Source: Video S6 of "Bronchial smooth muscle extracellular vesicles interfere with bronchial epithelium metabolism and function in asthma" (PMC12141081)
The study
The authors collect small extracellular vesicles (EVs) released by bronchial smooth muscle cells from severe asthmatic or non-asthmatic patients, add them to cultured primary human bronchial epithelium from non-asthmatic donors, and test what they do to its metabolism and function.

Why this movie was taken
It is one of three bead-tracking movies (no EVs, non-asthmatic EVs, asthmatic EVs), used to assess ciliary beating efficiency 6 h after EVs were added. This one is probably the asthmatic EV condition. The epithelium was rinsed to remove mucus and red fluorescent latex beads were placed on its apical surface. Tracking was done with the ImageJ plug-in TrackMate, from which mean speed and linearity of forward progression (mean straight-line speed divided by track mean speed) were extracted. Beads appear as grey-white spots on black; circles and many-coloured lines appear to be the tracking overlay (detections and tracks). The colour code is not explained. Single panel; no clock or scale bar; frame interval and pixel size not stated.

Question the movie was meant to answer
How do beads move over the surface of the epithelium in this condition, in speed and in straightness of path?

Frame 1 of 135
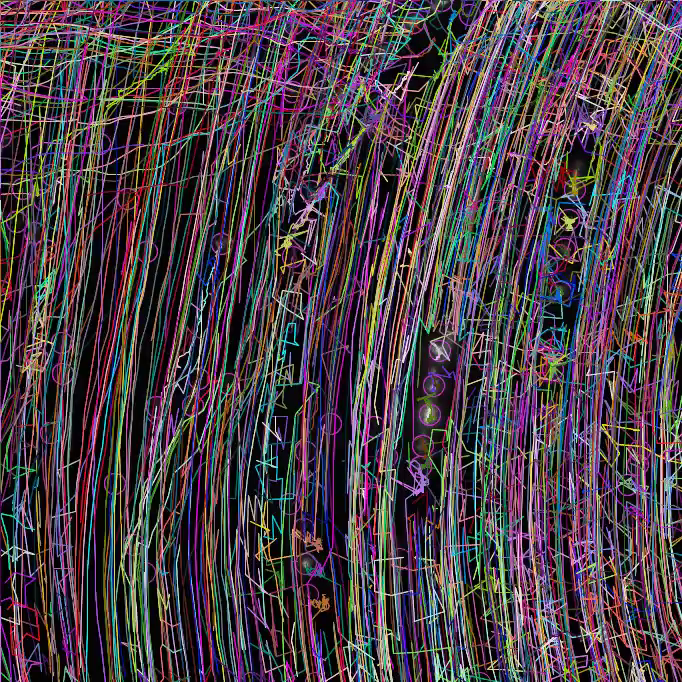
The bronchial epithelium clears its surface with multiciliated cells, whose dynein-driven cilia beat in an asymmetric, ATP-consuming stroke. When neighbouring cells share a planar polarity and coordinate their beats, the fluid above them moves one way; secretory cells normally add the mucus that this flow carries. Here the mucus has been rinsed off, so the beads report mainly the fluid flow and contact with cilia tips. The experiment asks whether smooth-muscle EVs, probably from asthmatic patients, alter that transport after 6 h; one movie alone cannot show an EV effect.

The tissue appears to be carrying beads along one dominant, gently curving axis: long, nearly parallel tracks span most of the field, as expected if ciliary polarity is aligned over many cells. The overlay is already full at frame 1, so it probably summarises the whole recording, and the direction of travel cannot yet be read. Along one margin, a second set of tracks runs almost crosswise and lies over the main stream instead of beside it. A differently oriented ciliary domain or a swirl could give this, but so could a second fluid layer at another height. Among the streams, some bright beads sit within small tangled tracks, probably held by residual mucus or over areas without ciliated cells, where beads on washed cultures stay immobile (PMC5799192). Other short, jagged tracks may be linking errors between beads, which would lower the measured linearity.

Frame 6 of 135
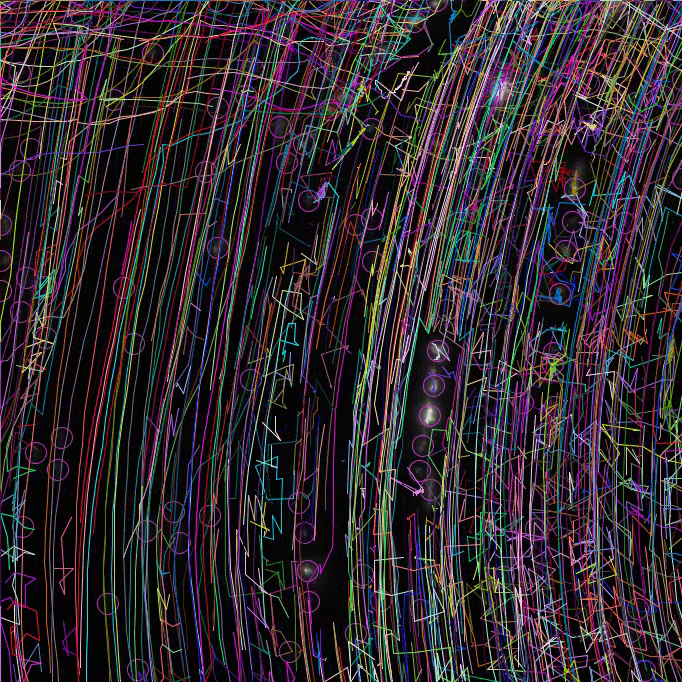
The multiciliated cells are probably driving a steady, one-way flow, and its direction can now be read: beads in the main stream travel away from the margin with crosswise tracks. One faint bead covers about a sixth of the field in five frames in nearly equal steps. A bright bead that enters at that margin in a distant stream moves at a similar speed. Similar speeds in separate streams fit ciliary forces pooled by the fluid over many cells, though cilia are not visible and passive drift of the liquid could contribute.

The crosswise tracks are real movement: a faint bead there drifts toward the far flank, away from the side stream, at only about 1% of the field per frame, while a bead following the main axis passes through the same margin at nearly 3%. A slower layer at another height is one possible reason.

The row of bright beads in the middle of the field stays put while neighbours pass, which supports local retention, probably by residual mucus or adhesion to cells. Such beads would lower mean speed without the surrounding flow being weak.

Many drawn tracks are missing in this frame, but those that remain lie where they did at the start. The overlay is still a fixed summary that is only partly redrawn, so its thinning says nothing about transport.

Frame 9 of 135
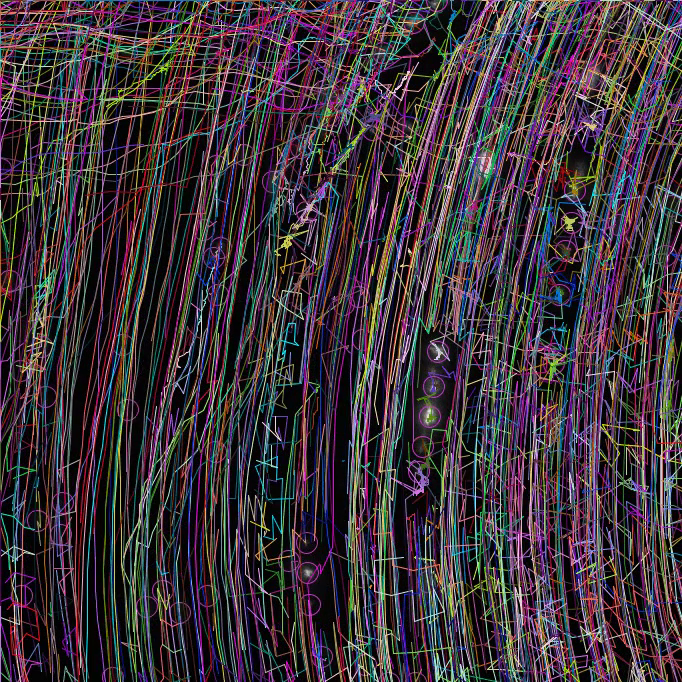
The multiciliated cells are probably still driving the same one-way flow, with no sign of slowing. The bright bead in the distant stream again advances about a tenth of the field in three nearly equal steps, matching its earlier pace. Three neighbouring beads on the far side travel almost as a fixed triangle, so the fluid there shows little local shear or swirling; a shared mucus strand could also hold them in formation. A group nearer mid-tissue moves somewhat faster, roughly 10 to 25%, perhaps because of local cilia density, beat strength or bead height above the cilia, none of which can be seen here.

Retention remains local: the row in the middle of the field stays held, and one bead within the otherwise fast side stream barely moves while others pass. This fits adhesion or residual mucus better than a broad loss of beating.

Many more tracks are now drawn although speeds are steady, so overlay density does not measure ciliary output.

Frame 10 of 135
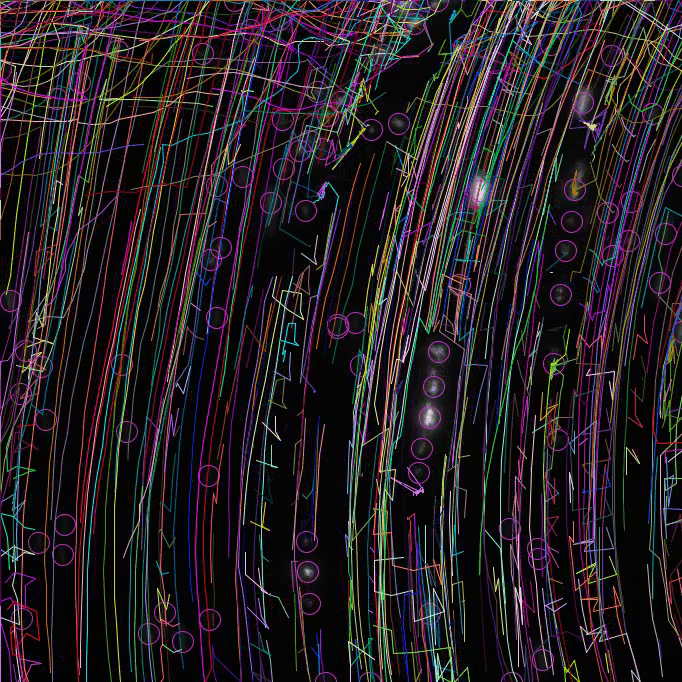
The ciliated epithelium is probably still transporting fluid at an unchanged pace. The bright bead in the distant stream and the far-side triangle each advance about 3 to 4% of the field in this single frame, as before. The group nearer mid-tissue still ranges slightly faster, so the small regional differences persist.

Retention is more widespread than my last note suggested. Within the side stream, at least three beads hold their places in a row, and a shorter row of three is also held farther downstream, in addition to the row in the middle of the field. All three rows lie along the local flow direction. That alignment would fit beads stuck to residual mucus strands drawn out by the current, but a chain of beads adhering to cells would look similar, and mucus is not visible.

The drawn tracks thin sharply again without any loss of speed, so this is not a transport failure.

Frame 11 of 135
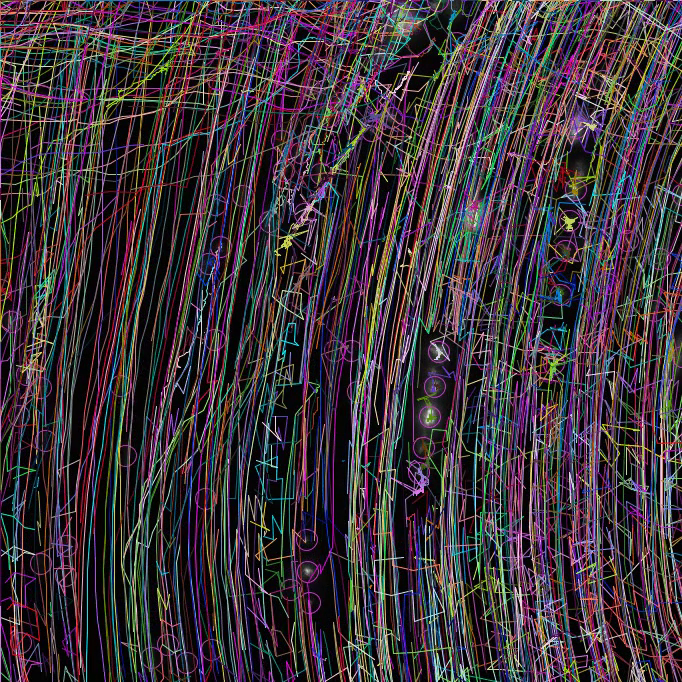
The ciliated epithelium is probably still driving the same steady flow: the bright bead in the distant stream and the far-side triangle again advance about 3 to 4% of the field, in line with their neighbours. The sudden return of dense tracks is the same set of tracks being fully redrawn, so it does not mark a burst of beating.

The beads in the mid-field and downstream rows stay held. Several held beads, including some in the side stream, have compact tangled tracks. Since the tracks summarise the recording, this is what long retention should leave. The tangling could come from cilia jostling tethered beads, but localisation noise would look the same.

The side stream shows many crosswise zigzags, although beads that can be followed run straight. Because one step is about as long as the gap between some neighbouring beads, mislinking is likelier than disordered beating there, and it would lower the measured linearity.

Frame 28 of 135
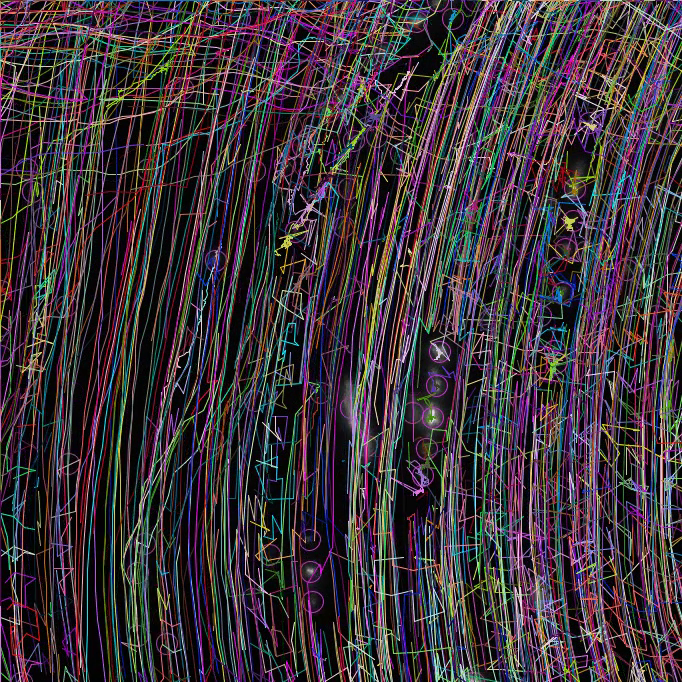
The ciliated epithelium probably keeps pumping at a steady rate. Two bright beads in neighbouring streams on the side-stream half each advance about 4% of the field per frame, and a third nearer mid-tissue advances about 3.3%. All three follow smooth, gently curved paths with no stops or reversals, so their transport is both sustained and directed. The roughly 20% speed difference lasts over much of the field, which suggests a lasting difference in ciliary drive or bead height, not a brief fluctuation.

The fastest bead passes right beside the mid-field held row without slowing or visibly deflecting, while that row and the downstream row stay put. Retention is therefore very local, consistent with anchoring to residual mucus or cells without arrest of the surrounding flow. It is also graded: upstream of the downstream row, two retained beads creep along by roughly 1.5 and 3% of the field over the whole interval, about a twentieth or less of the speed of the free beads. Slow creep fits beads dragged through or along a yielding film, such as residual mucus, better than firm adhesion to a cell. The moving beads look more diffuse, so they may ride higher, above the retaining layer, though motion blur or clumping could contribute.

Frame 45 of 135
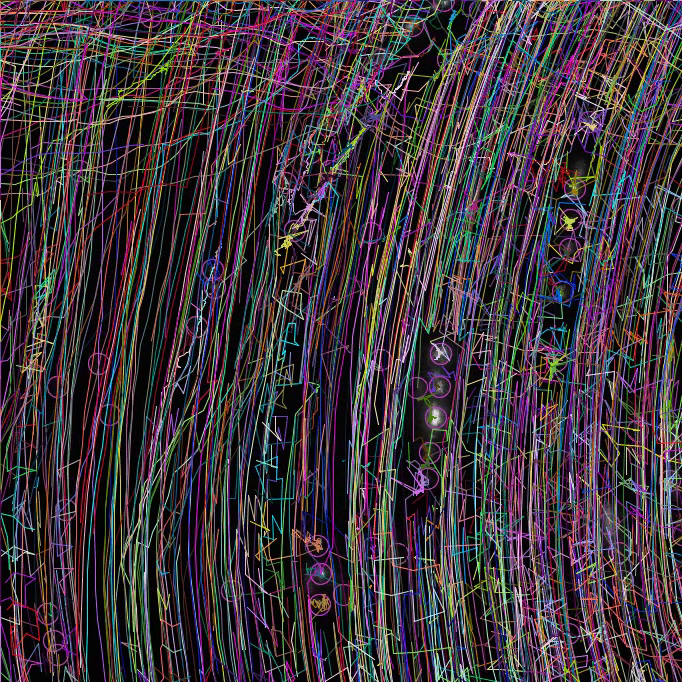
The ciliated cells probably keep driving flow with no sign of fatigue. The bead that was the slower of the three in the last note now passes the downstream row at about 4.2% of the field per frame, having covered the upstream half at about 3.4%; a later diffuse bead in the side stream covers about 4%. One bead speeding up along its path points to stronger drive, or a different bead height, farther downstream.

Near the upstream margin, one bead moves crosswise, toward the far flank, at about 2% of the field per frame and keeps going for at least eight frames. Another crosses nearly the same spot within a frame or so, heading downstream at about 3%. Two directions at one place argue against a simple patch of differently oriented cilia; flow that changes with height is a likelier guess.

In a held population, the three beads of the downstream row shift together by just over 1% of the field, mostly crosswise to the flow and mainly late in the interval, keeping almost the same spacing. The upstream end of the mid-field row and the held side-stream beads barely move, which argues against drift of the whole culture. Moving as a unit favours a shared tether, probably a residual mucus strand pushed by flow or cilia, though a local shift of the cell sheet is possible. These rows are therefore held but not rigidly fixed.

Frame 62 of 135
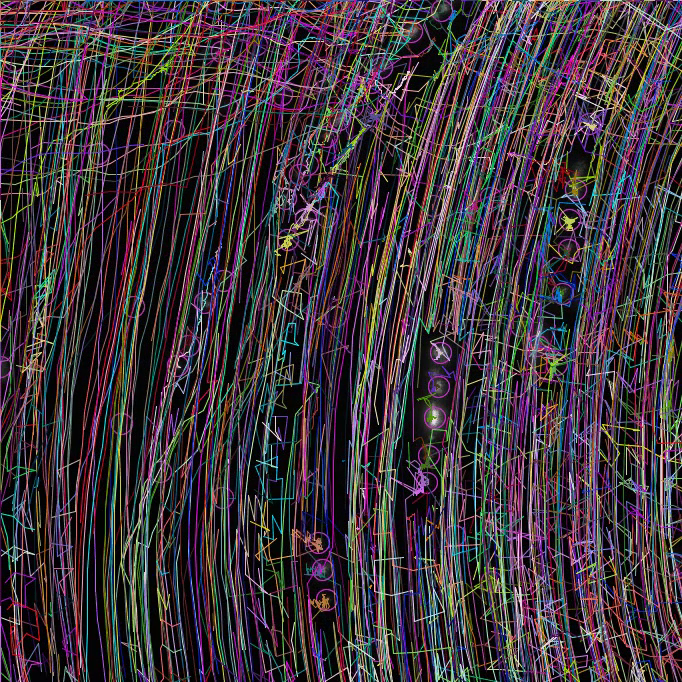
The ciliated epithelium probably keeps driving the same steady flow. On the side opposite the side stream, beads followed early in the interval cover about 3.4 to 3.5% of the field per frame in the upstream half and about 4.1% farther downstream. Other beads followed late in the interval move at about 3.3 to 3.4%, so I see neither slowing nor a burst. Since faster travel downstream was also seen along a single bead's path, the drive probably differs along the tissue, although bead height could add to it.

The downstream held row shifts slightly farther along and across the flow, then all three beads creep back upstream by just under 1% of the field. The mid-field row's upper beads and the held side-stream beads barely move. A coherent retreat against the current argues against simple slipping and would fit an elastic mucus tether relaxing, although local cilia contact or slight movement of the underlying cells could do the same; the shift is small, so this remains tentative.

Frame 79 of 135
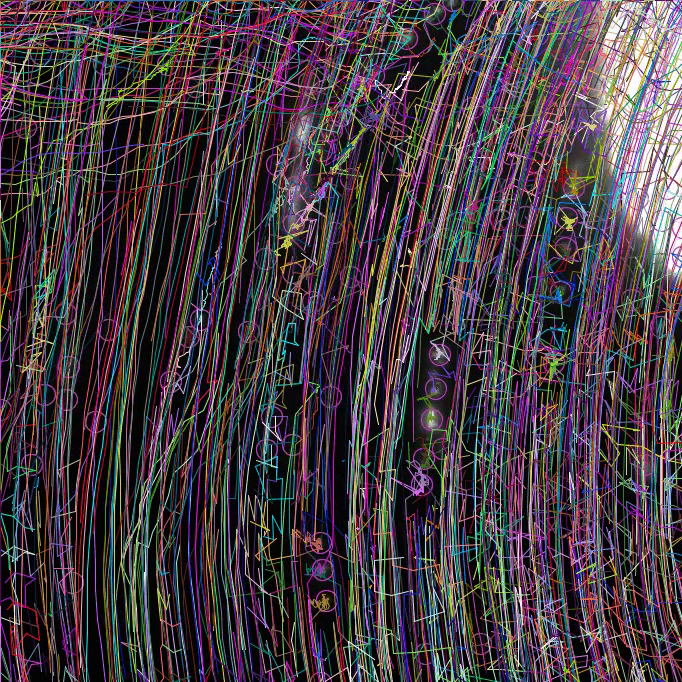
The ciliated epithelium is probably now carrying bulky cargo as well as single beads. A very bright mass, most likely a large bead clump or bead-loaded mucus, enters the side stream late in the interval. Its leading edge then advances downstream by roughly 4 to 5% of the field per frame, close to the speed of a diffuse bead that passed just ahead of it (about 4%). An elongated, fainter cluster nearer mid-tissue enters at almost the same time and also travels at about 4%. Transport at the ordinary pace argues against a lighting change and suggests both ride the existing current; neither shows a stronger beat.

The mass reaches the zone beside the held side-stream beads, yet these stay put, so their anchorage resists it so far. The downstream row keeps its position, and the mid-field row's downstream end shifts only about half a percent.

Inside the mass the signal saturates, so detections there are unreliable measures of local flow.

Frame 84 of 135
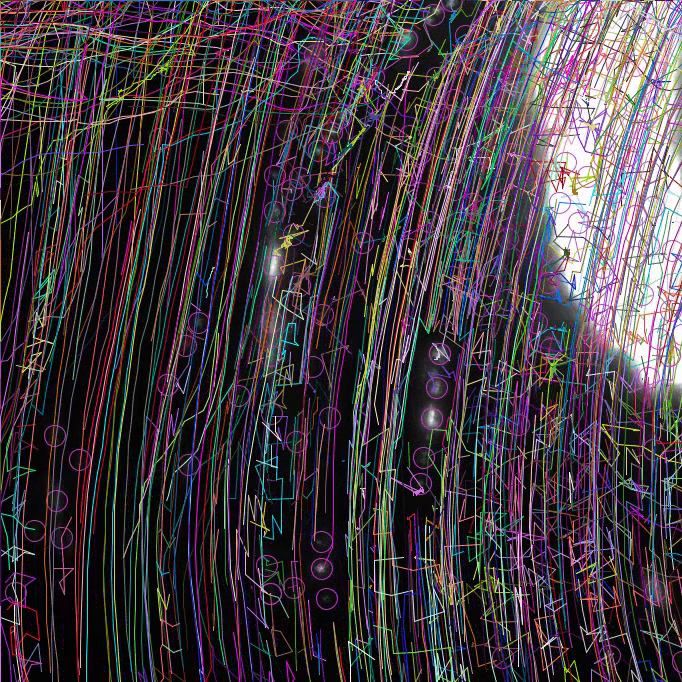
The ciliated epithelium probably keeps carrying the bulky mass without stalling and at much the same pace as everything else. Followed along the local streamlines, its leading edge advances about 4% of the field per frame or a little more. The elongated cluster nearer mid-tissue covers about 4%, and separate beads on the far side also about 4%. The mass therefore shows no lag that would point to extra drag or an overloaded ciliary layer, although its saturated, oblique edge leaves some error in the speed.

The mass now overruns the upper held beads of the side stream and hides them, so whether they stay anchored or are swept up is unknown; tracks redrawn there are not evidence either way. A held bead just ahead of the front stays put.

The cluster keeps moving as a unit, consistent with cohesive cargo. The mid-field and downstream rows do not visibly shift, so any disturbance from the mass does not reach them yet.

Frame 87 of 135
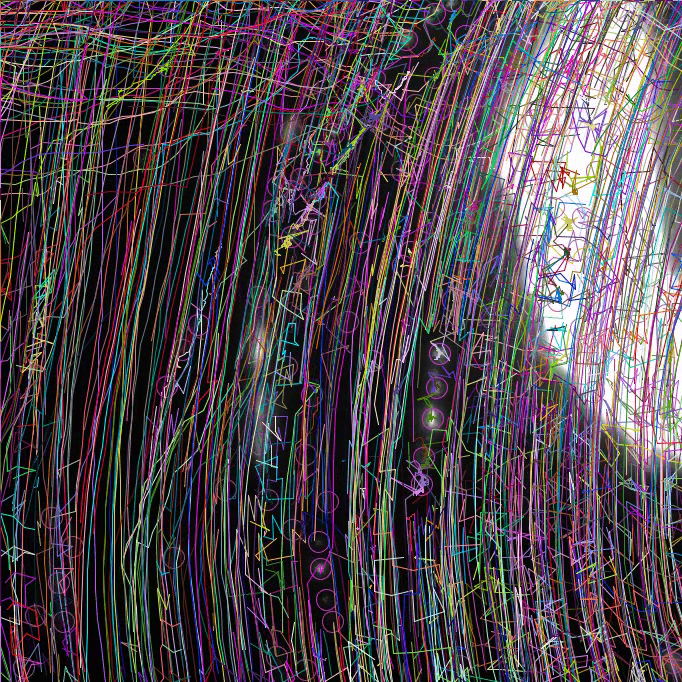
The ciliated epithelium probably keeps carrying the bulky mass at close to the ordinary pace. Its leading edge advances about 3.5 to 4% of the field per frame, the elongated cluster nearer mid-tissue about 3.9%, and separate far-side beads about 4%. Extra drag is therefore not needed to explain its movement, and the cilia show no sign of being overloaded.

The mass also reaches farther toward mid-tissue, as expected when an oblique body slides downstream, though some spreading is possible. A dimmer zone now opens along its outer flank, so it may be a band of limited width and not an endless sheet.

The held side-stream bead just ahead of the front is now reached and obscured, leaving its anchorage untested. The mid-field and downstream rows stay put even as the mass passes closer, so retention there still withstands the flow.

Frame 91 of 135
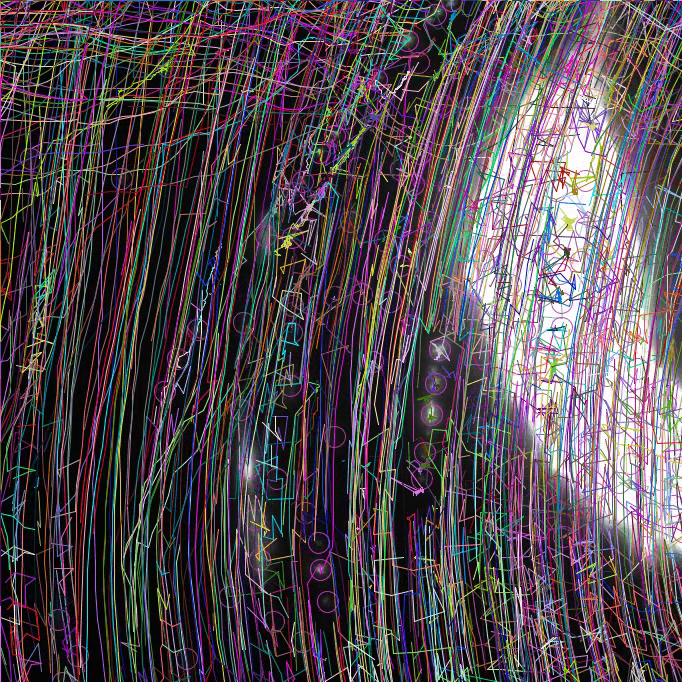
The ciliated epithelium probably keeps carrying the bulky mass at nearly the ordinary pace, and its trailing end is now emerging. Its upstream end tapers inside the field and the darker zone along its outer flank widens, so it looks like a discrete elongated body, supporting my suggestion that it has limited width. Its leading edge still advances about 3.5% of the field per frame, while the elongated cluster nearer mid-tissue covers about 4.3% and a fainter body following that cluster about 3.9%. The edge is too blurred to show whether the mass truly lags.

The mass comes right beside the mid-field held row without dislodging it. The row's beads shift together upstream by roughly half a percent, mostly in the last two frames. Elastic recoil of a mucus tether or a local disturbance from the mass could do this, but glare from the mass might bias so small a displacement. The downstream row barely moves, while the covered side-stream beads remain hidden.

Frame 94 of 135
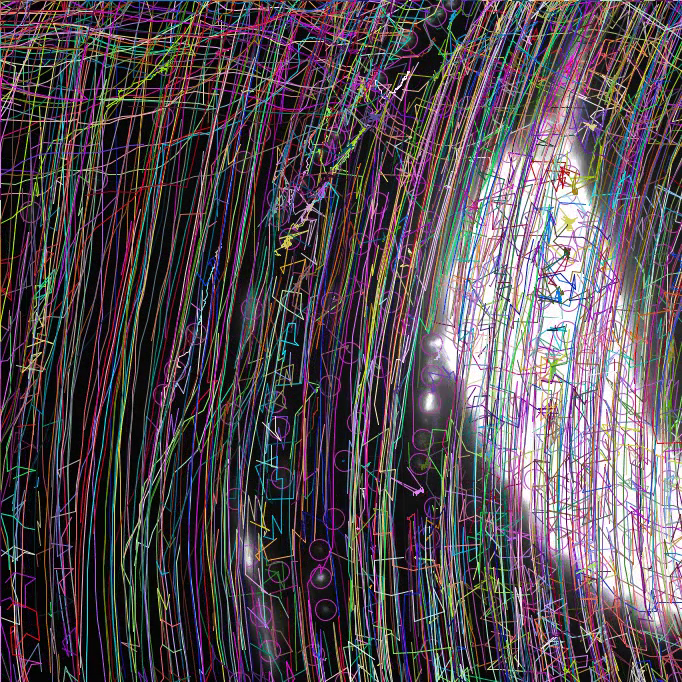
The ciliated epithelium probably keeps propelling the mass as one coherent body: its leading edge and tapering tail both advance about 3.5 to 4% of the field per frame, so it is not visibly stretching. The elongated cluster nearer mid-tissue moves at about 4%, so the mass is not clearly slowed.

As the mass's flank reaches the mid-field row, the row retreats upstream in successive steps and shortens by roughly a tenth. Its upstream bead shifts by just under 1% of the field and its brightest bead farther down by nearly 2%. This gradient fits a stretched mucus strand anchored upstream and recoiling, perhaps because the passing mass reduces local drag. Cilia contact or deformation of the cell layer could also contribute. The row also moves slightly away from the mass, which makes the glare explanation in my last note less likely.

The downstream row instead slides about 1% downstream, mostly in the last two frames, so whole-culture drift cannot explain both. The covered side-stream beads remain untested.

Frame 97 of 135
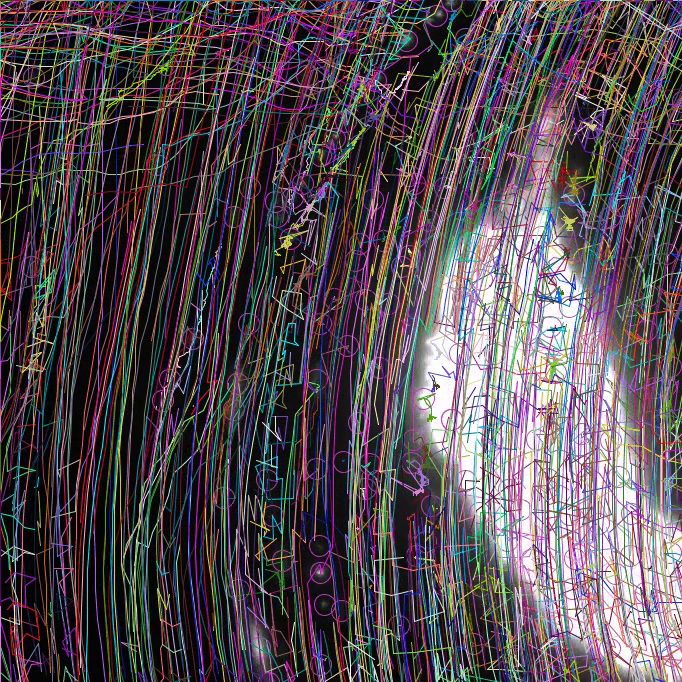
The ciliated epithelium probably keeps propelling the mass at a steady pace: its outer trailing edge advances about 4% of the field per frame and its inner flank, next to the held row, nearer 3%. The elongated cluster, now leaving the field, covers at least 4%. The slower inner flank might mean extra drag beside the held row, but an oblique, diffuse outline could give the same difference, so I cannot establish a lag.

The mass's flank now overruns the upper mid-field row. Its brightest bead shifts slightly away from the mass and upstream, then disappears into the saturated signal, so whether the strand holds or is swept along cannot be judged.

The downstream row retreats upstream by roughly 0.6 to 0.7% of the field, in two successive steps, undoing about half or more of its earlier slide. Reversible motion fits an elastic mucus tether better than progressive detachment, although rocking of the cell sheet remains possible.

The mass's tail is clearing the position of the uppermost held side-stream beads, but none is clearly resolved there yet, so their fate remains open.

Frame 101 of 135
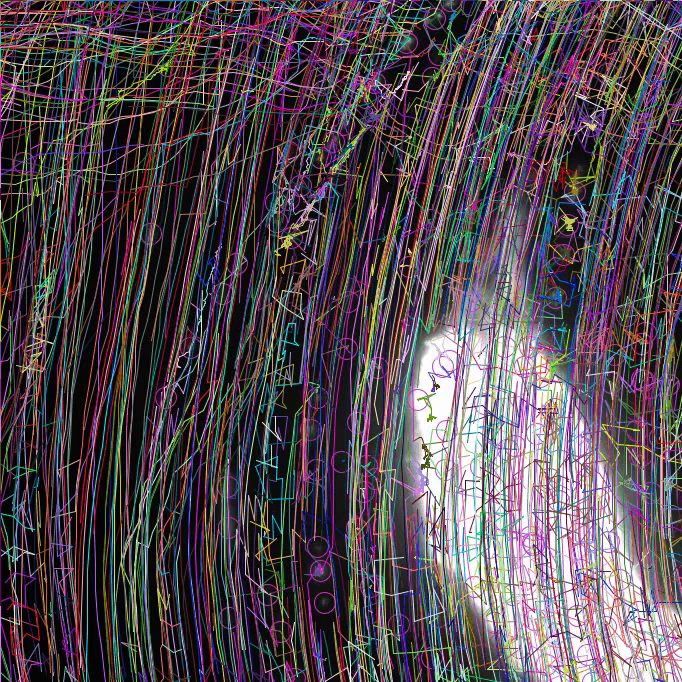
The ciliated epithelium probably continues to sweep the mass away at the usual pace: its bright trailing shoulder and faint tail both move about 3 to 4% of the field per frame, with the tail following the same curved path as the single-bead tracks. The mass therefore still behaves like passive cargo in the shared current, with no sign of a local stall.

Its departure now tests side-stream retention. As the tissue clears, detections reappear near the old compact tracks of at least two upper held beads. This suggests that their anchors, perhaps residual mucus, survived the passage and that the mass may have slid over them. The beads themselves are hard to resolve beneath the overlay, so their identity remains tentative.

Meanwhile the inner flank covers the rest of the mid-field row, leaving its fate open. The downstream row shifts by only a few tenths of a percent, so its recoil has not continued.

